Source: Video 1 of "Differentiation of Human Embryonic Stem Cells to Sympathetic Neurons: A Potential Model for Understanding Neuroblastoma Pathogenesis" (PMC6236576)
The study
The authors differentiate the human embryonic stem cell line H9 towards neural crest-like cells and sympathetic neuron-like cells by coculture with mouse stromal PA6 cells, with BMP4 and neuronal supplements, and sort the cells for the neural crest marker p75 (CD271).

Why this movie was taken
It is part of the live imaging of sorted cells. H9 cells were sorted by FACS for p75 on day 8 and the p75+ fraction was plated on adherent PA6 feeder cells, in neuronal medium with B27, NGF, FGF2 and EGF. Single panel, transmitted light (phase contrast in appearance), Nikon Biostation; no fluorescent marker, so nothing in the image labels H9-derived versus PA6 cells. Scale bar 0.20 mm. The printed clock runs from 20 Jan 22:41 to 25 Jan 15:41 (113 h, 114 frames, so about 1 h per frame); the caption instead says 12 hours between days 8 and 12, which does not match.

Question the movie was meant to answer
How do sorted p75+ cells behave over time on a feeder layer; do they move, and does their position bear any relation to the feeder cells?

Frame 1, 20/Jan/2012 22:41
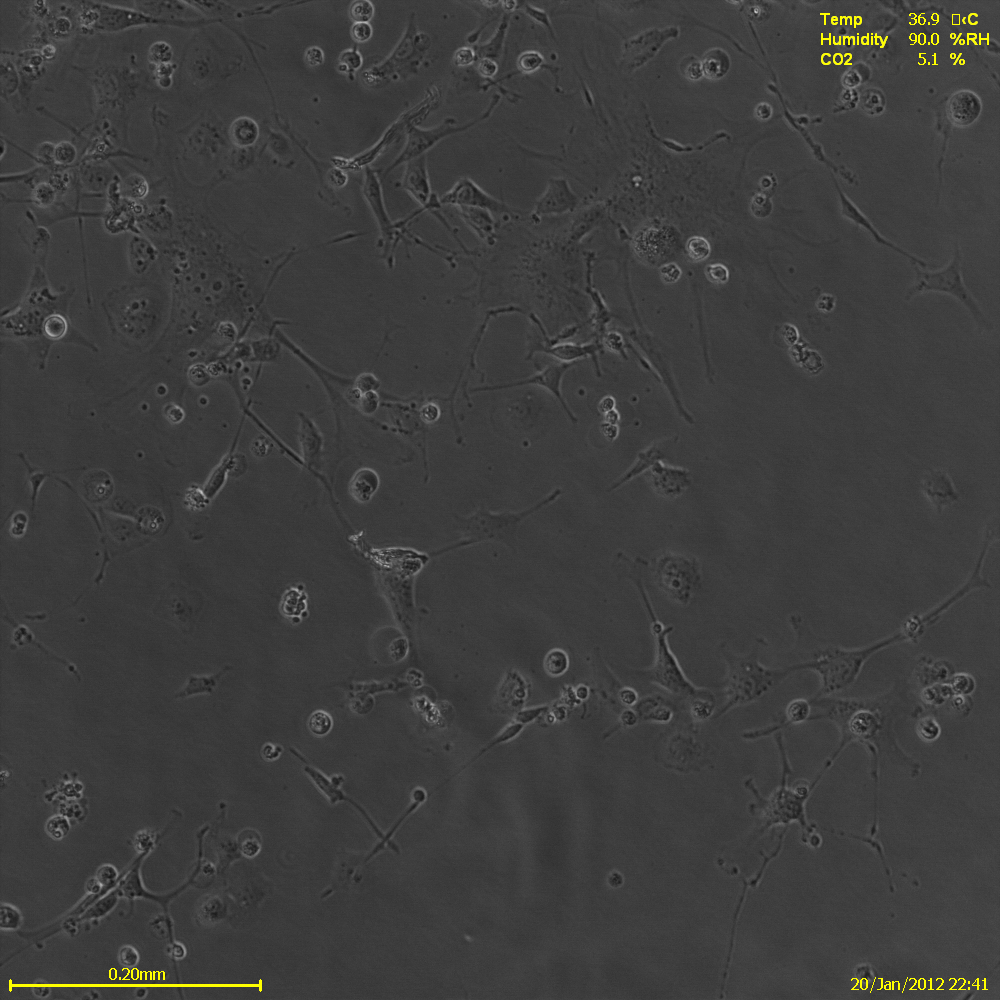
This coculture pairs sorted human p75+ cells, enriched for neural crest-like cells, with mouse PA6 stromal feeders. In embryos, neural crest cells leave the neural tube, migrate on matrix and alongside other cells, and some become sympathetic neurons. In culture, PA6 cells are known to promote neural differentiation through secreted and surface-bound factors. NGF can bind p75 and, where present, TrkA, while FGF2 and EGF favour survival and proliferation. The movie asks whether the sorted cells move, and whether feeders influence where they settle.

At the start the culture is sparse and only partly attached, with much bare substrate between cells, so the feeders do not form a closed layer here. A few cells are very thinly spread, with granular central cytoplasm, and are probably PA6. Slender spindle and stellate cells extend long, often beaded processes, several touching neighbours or lying along the edge of a spread cell. They could be crest-like cells, but stromal cells can also look like this, and beading can mark a neurite, a retracting process or a stressed one. Many rounded cells, single or clustered, are probably loosely attached or, where granular and fragmented, dying, plausibly from sorting and plating. One frame cannot show migration or feeder preference.

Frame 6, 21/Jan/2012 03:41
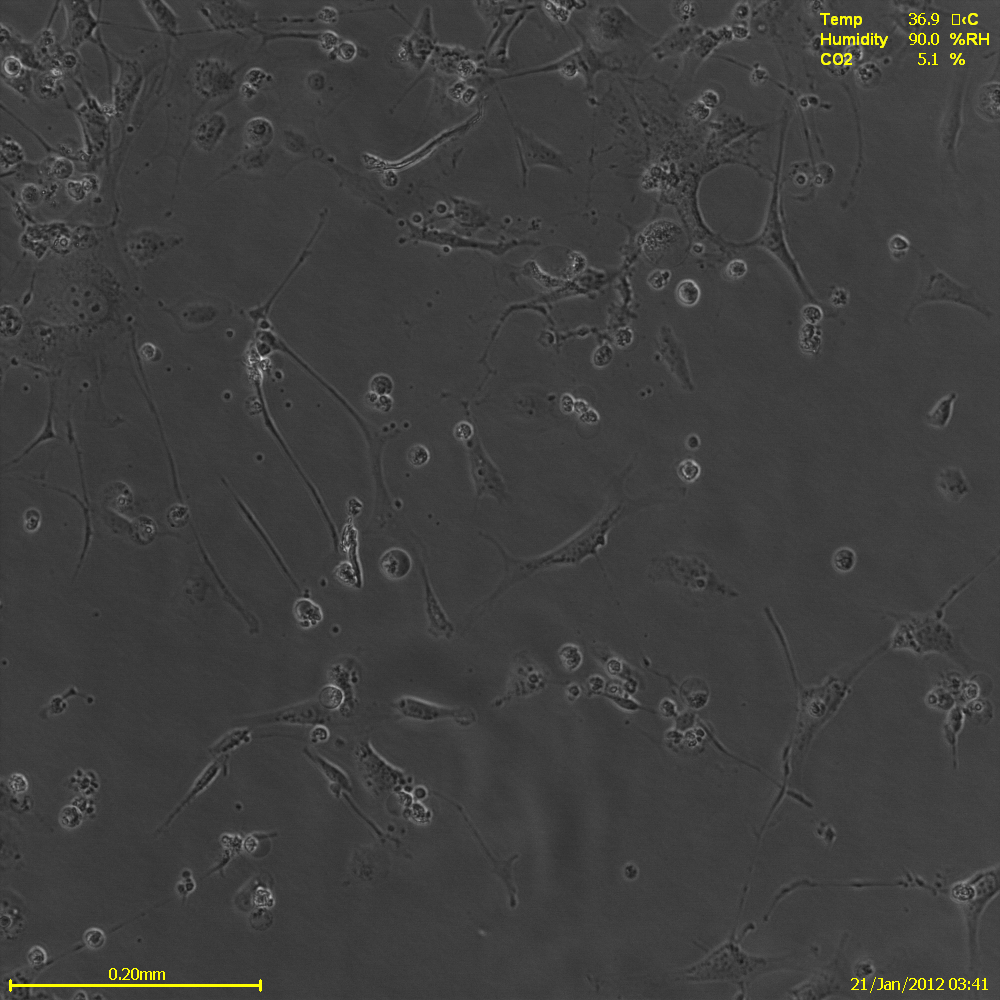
The attached cells are strongly motile within hours, and that includes the putative feeders. The thin, broad cell near the left edge carries its large nucleus about 100 µm further left, roughly 20 µm per hour. The slender cells clustered at its margin keep their anchorage and long processes, so contact is lost mainly because the broad cell leaves. If it is PA6, the feeders are a moving landscape, and a change in proximity need not mean that crest-like cells are seeking or avoiding them.

Other spindle and stellate cells reshape and relocate from hour to hour, consistent with adhesion turnover and actomyosin contraction, although many cannot be tracked individually. Beside the upper spread cell, a smooth round gap opens and widens, its curved border suggesting cytoplasm under tension. Several rounded cells barely move, which fits weak spreading or poor viability. I see no shared direction of migration yet.

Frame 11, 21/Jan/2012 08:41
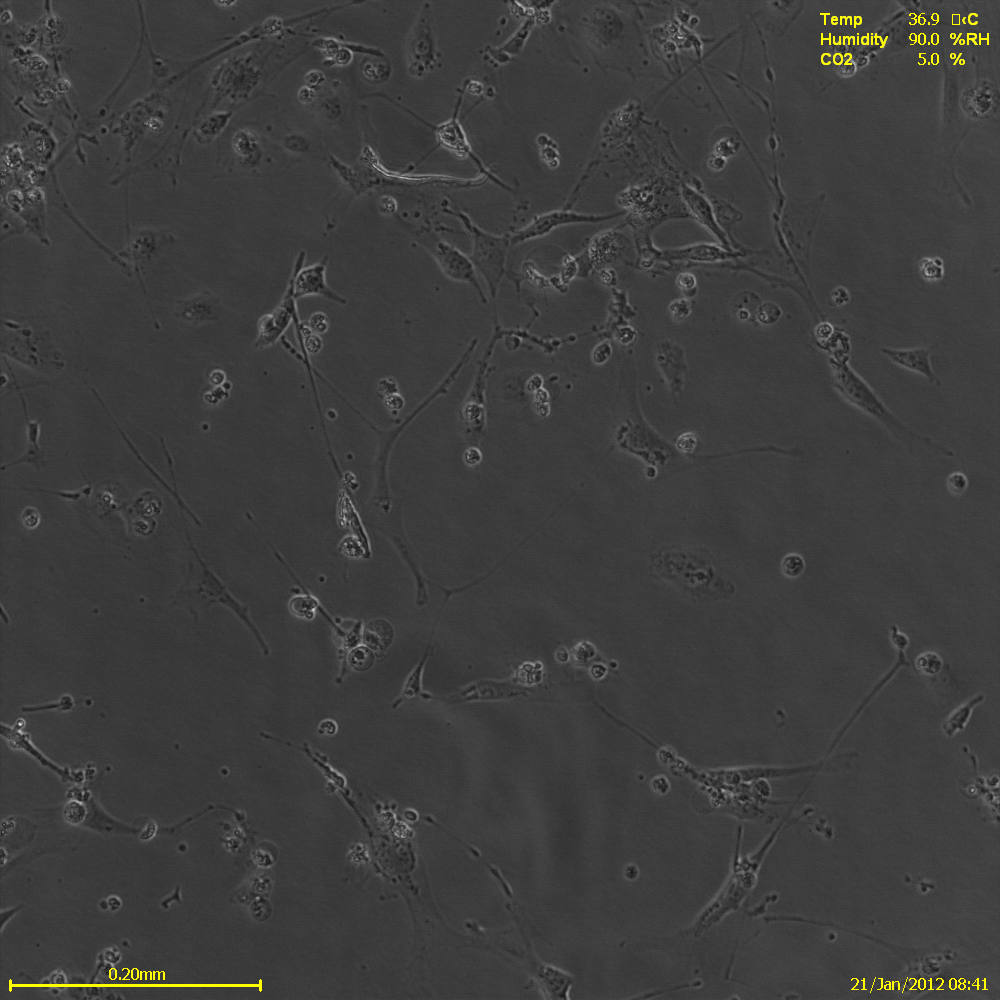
The attached cells keep migrating at about the same pace, but in different directions and with changing partners. The stellate cell in the open centre moves steadily toward the crowd above, about 95 µm in 5 h, becoming more compact. A cell at lower right goes the other way, about 160 µm onto barer substrate, while a long thin strand still reaches back toward its former neighbour. Opposite headings argue against one gradient or fluid flow moving everything. This looks more like individually polarised cells, probably redirected by contact, though contact guidance is not shown.

The round gap beside the upper spread cell outlasts the departure of the spindle cell bordering it, then disappears after 06:41 as slender cells occupy the area. That spindle cell was therefore not its sole support; the gap was a transient opening in mobile cells. Many rounded cells and beaded fragments hardly move, supporting poor viability. Contacts form and break within hours, so no stable feeder preference is evident.

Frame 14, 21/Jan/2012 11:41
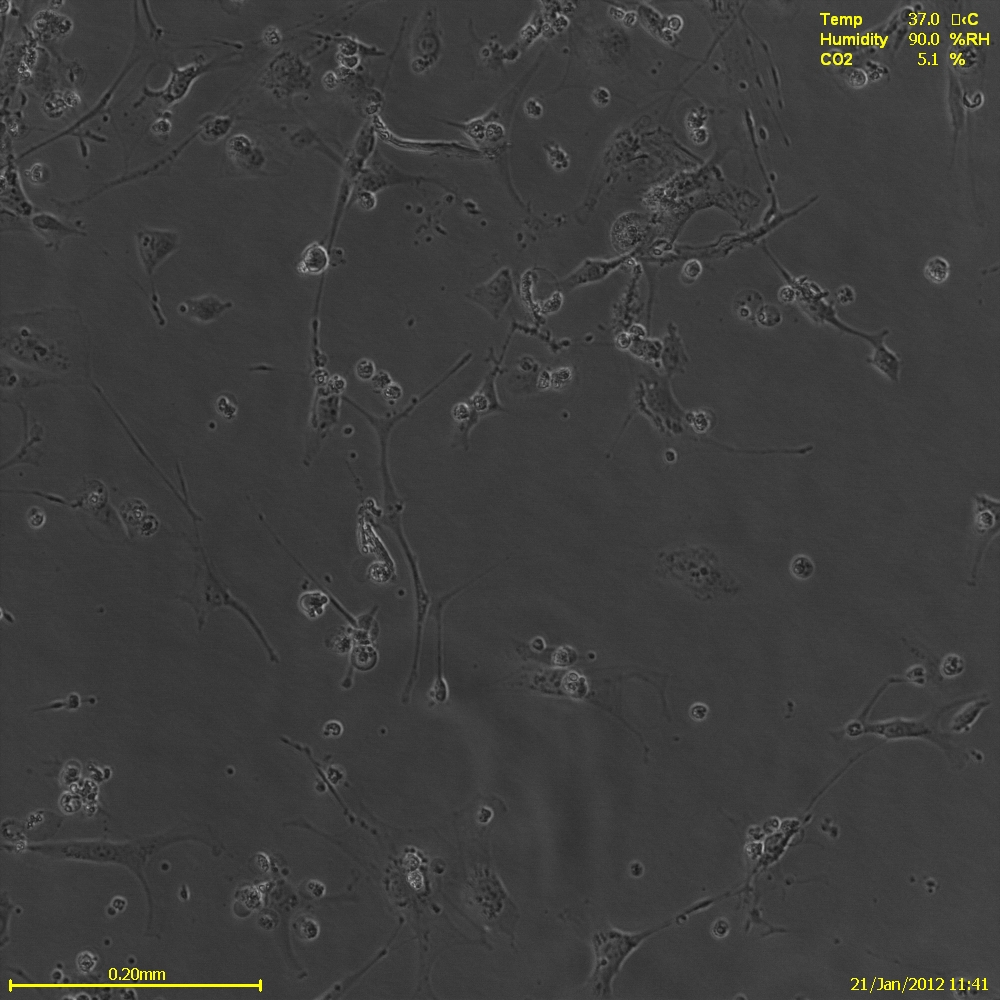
The attached cells keep exchanging contacts, and some pull on what they touch, so not every displacement is migration. Just below the central group, a spindle cell touches a previously still, rounded cell through a thin process at 10:41. An hour later that rounded cell appears beside its body, about 45 µm nearer, probably dragged by process retraction, though identity across the step is not certain. Over the same hour the flat cell above loses its thin link to this spindle cell and becomes a compact polygon, while the beaded strand reaching sideways breaks up, as expected of a strained or retracting process.

The forked cell in the open centre holds its upper arms while its tail lengthens about 80 µm in 3 h, suggesting firm adhesion at one end and protrusion at the other. A neurite or a migrating cell's process could do this. A smooth-arched opening again borders the upper spread cell, so the earlier gap was not a one-off; tension between a few adhesions could explain both. Feeder preference remains unresolved.

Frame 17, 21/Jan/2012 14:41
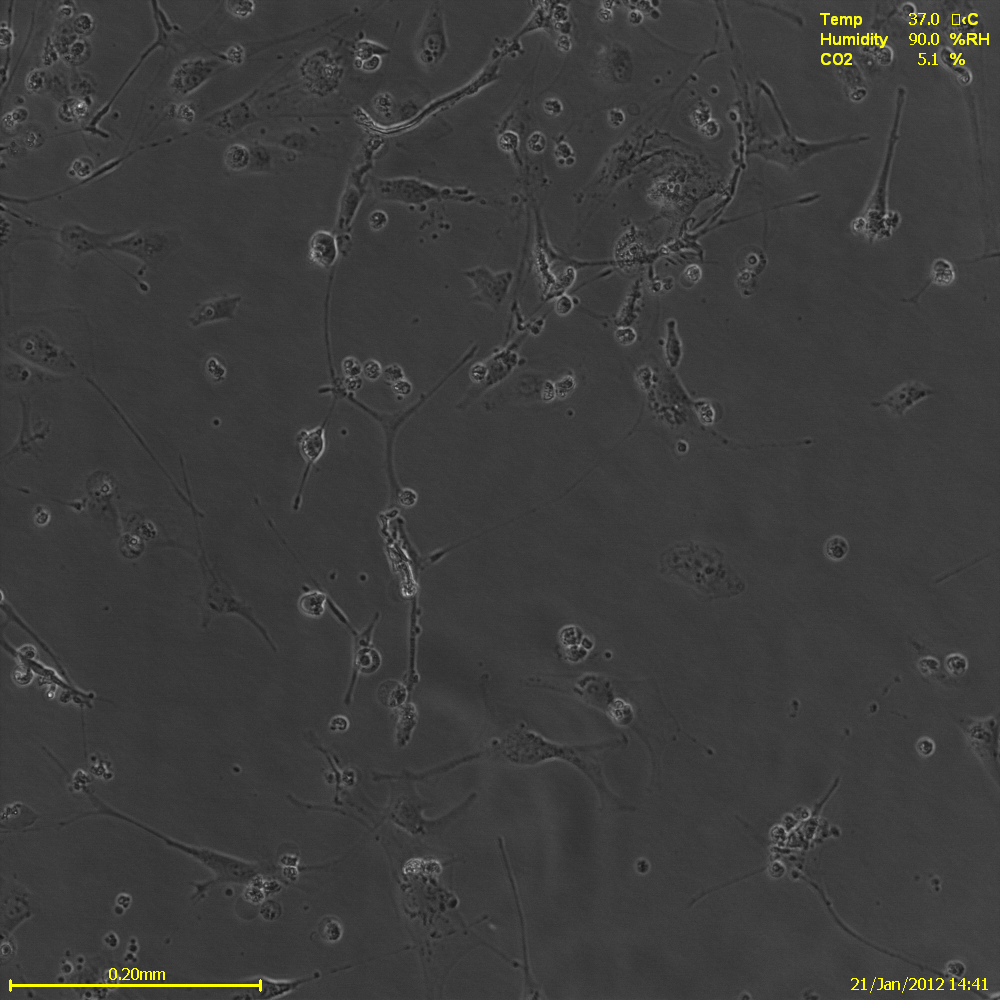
The chain of contacts is being remodelled by pulling cells, and links fail when their partners migrate apart. At right, the paired bodies separate from about 80 to 140 µm; the upper one raises a straight process roughly 100 µm long, while the lower one becomes a compact polygon. Further down, the spindle cell walks to the edge of the field. Its thin link to the refractile cluster has already parted by 12:41, leaving a short stub on the cluster, and the strand it leaves behind, leading up to a rounded cell, breaks into beads, supporting the strained-process reading.

A broad, possibly stromal, cell near the bottom travels steadily about 120 µm upward over 3 h and re-spreads with long arms, so the likely feeders still move as fast as the rest. By contrast, the forked cell's arms stay put, indicating durable adhesions there.

Beside its left arm, a granular cell rounds up at 12:41, then probably regains a spindle shape with a new tail by 14:41. I was therefore too quick to link granularity and rounding with death: in some cells it may be temporary detachment. No lasting feeder preference is evident.

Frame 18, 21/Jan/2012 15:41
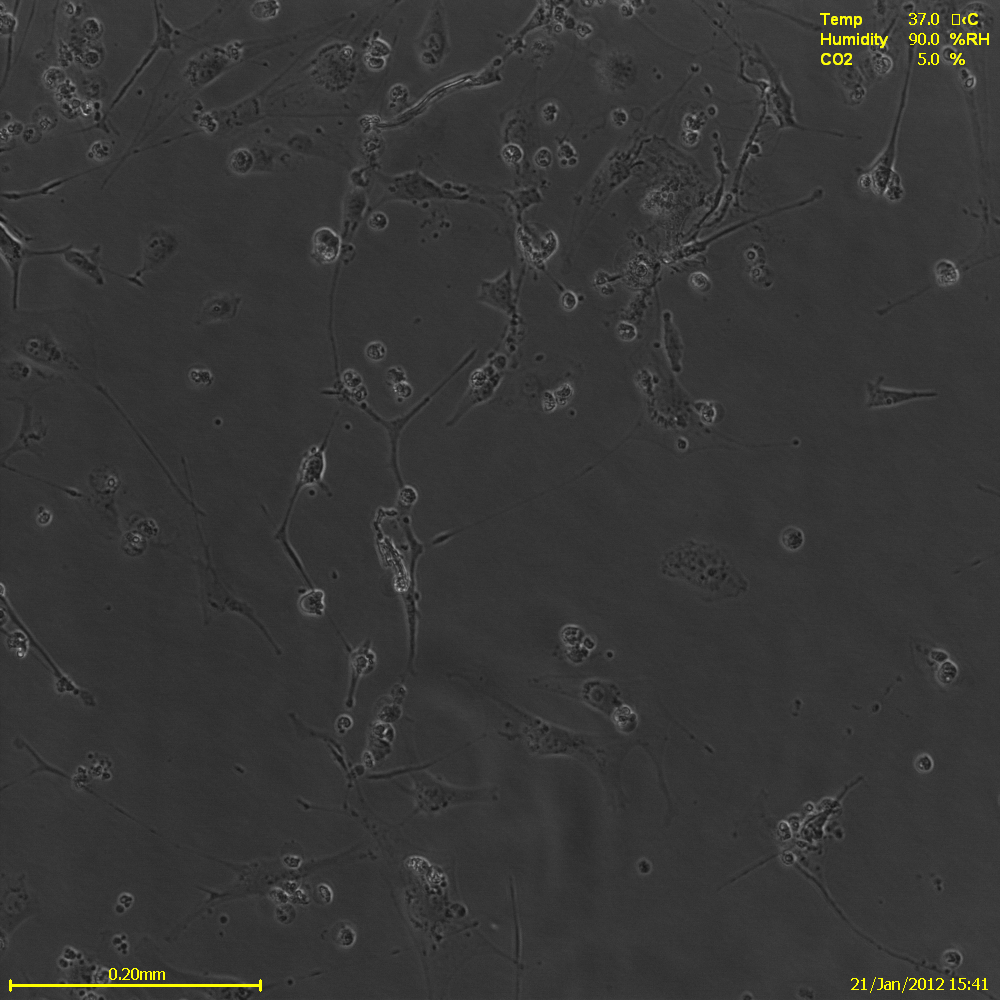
The granular cell below the forked cell's left arm is alive and polarised, which firms up the earlier correction about rounding. Its body advances about 20 µm while its tail nearly doubles to about 100 µm and reaches a stationary rounded cell. The extension is active growth rather than stretch between separating anchors, though one meeting cannot show attraction.

At right, the tall cell's body moves about 35 µm along the straight process it raised earlier, so that process led its migration. The rounded cells at its rear travel with it, so some rounded cells are passengers. The neighbouring compact polygon becomes a wedge with one long arm, probably re-polarising after losing contact.

Beside the upper spread cell, a bridge between two granular cells disappears and its left-hand owner contracts into a refractile arc, consistent with detachment under tension. Contacts still turn over within an hour, without feeder preference.

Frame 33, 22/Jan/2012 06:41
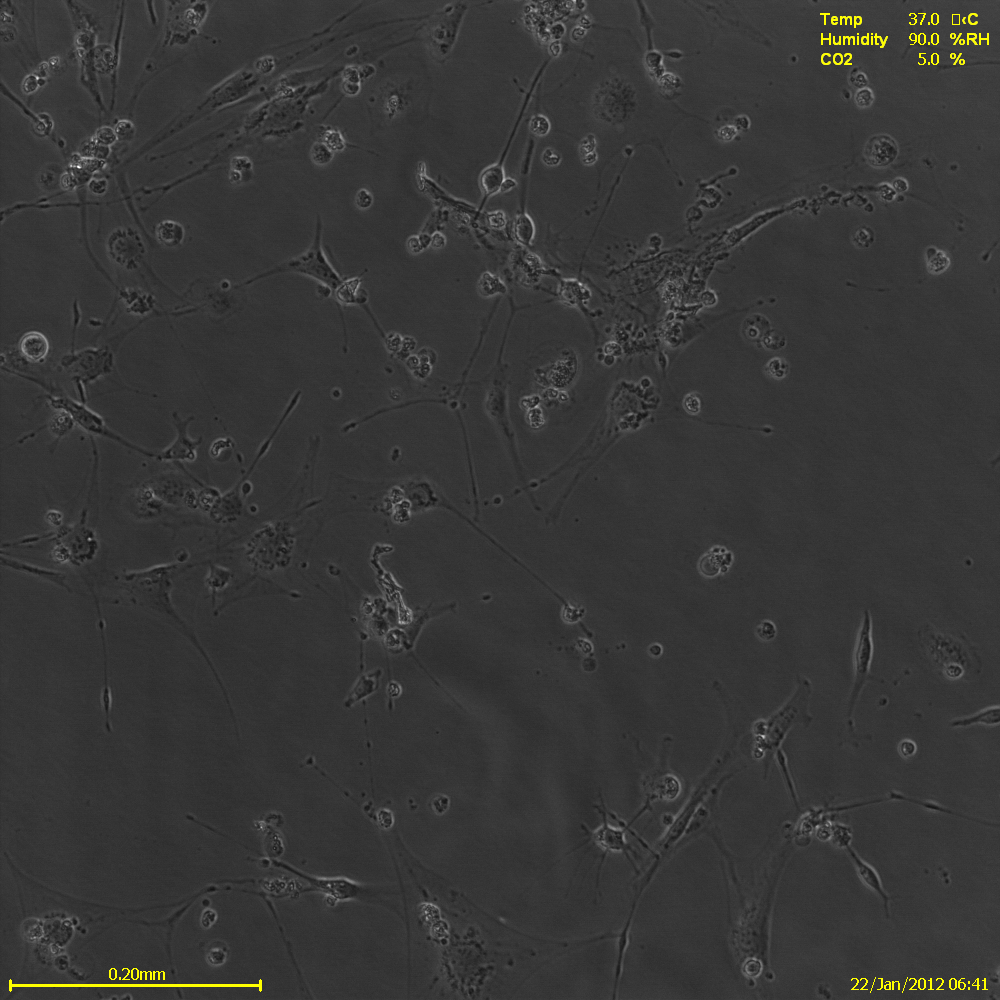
The cells now combine longer-lived processes with continued migration. The forked cell keeps its arms until 23:41, while its tail meets a long strand, but within the next hour both break into rows of beads. Its adhesions were therefore durable only for hours. Nearby, a compact cell in the central group has sent out a thin branched process by 01:41. Its branch point stays nearly fixed while one branch lengthens to about 90 µm, then the other does, which looks more neurite-like than a trailing tail, though identity is unproven.

The upper spread cell shifts early, then slows, and compact cells and processes accumulate along its border. One long strand stays anchored there overnight. This is the first hint of lasting association with a possible feeder, but it could reflect crowding or shared adhesion.

The isolated flat cell at right stays put through 22:41, then collapses within an hour into a lobed, refractile body and has not re-spread seven hours later, favouring death over mitosis. Elsewhere, spindle and broad cells now occupy the formerly sparse lower right, so settlement is not confined to one feeder.

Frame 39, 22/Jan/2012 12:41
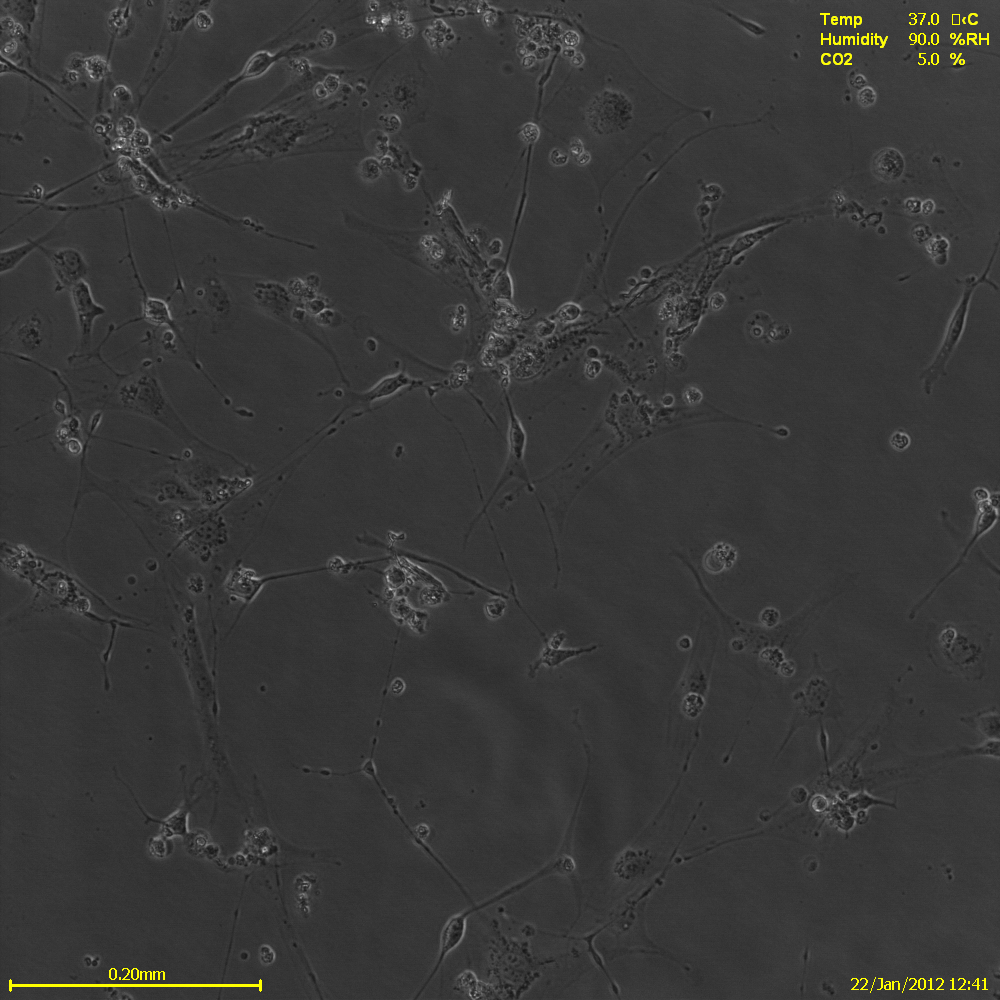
Existing processes now seem to act as tracks. By 09:41 a spindle cell from the left-hand group is joined to one arm of the branched process and moves along that line toward the central group, about 100 µm in 3 h. This is the best candidate so far for contact guidance, although traction on the strand, or a heading it already had, could do the same. From the rounded cluster at upper left, a thin process advances steadily after 09:41, about 15 µm per hour, as expected of a neurite or a leading process.

The stellate cell between these groups flattens into a broad, granular cell by 09:41. If it is the same cell, as its position suggests, spread shape alone cannot identify PA6. Compact cells pack more densely beside the upper spread cell, extending the hint of association, but adhesion to one another would also explain that. The lobed body at right still has not re-spread, further favouring death.

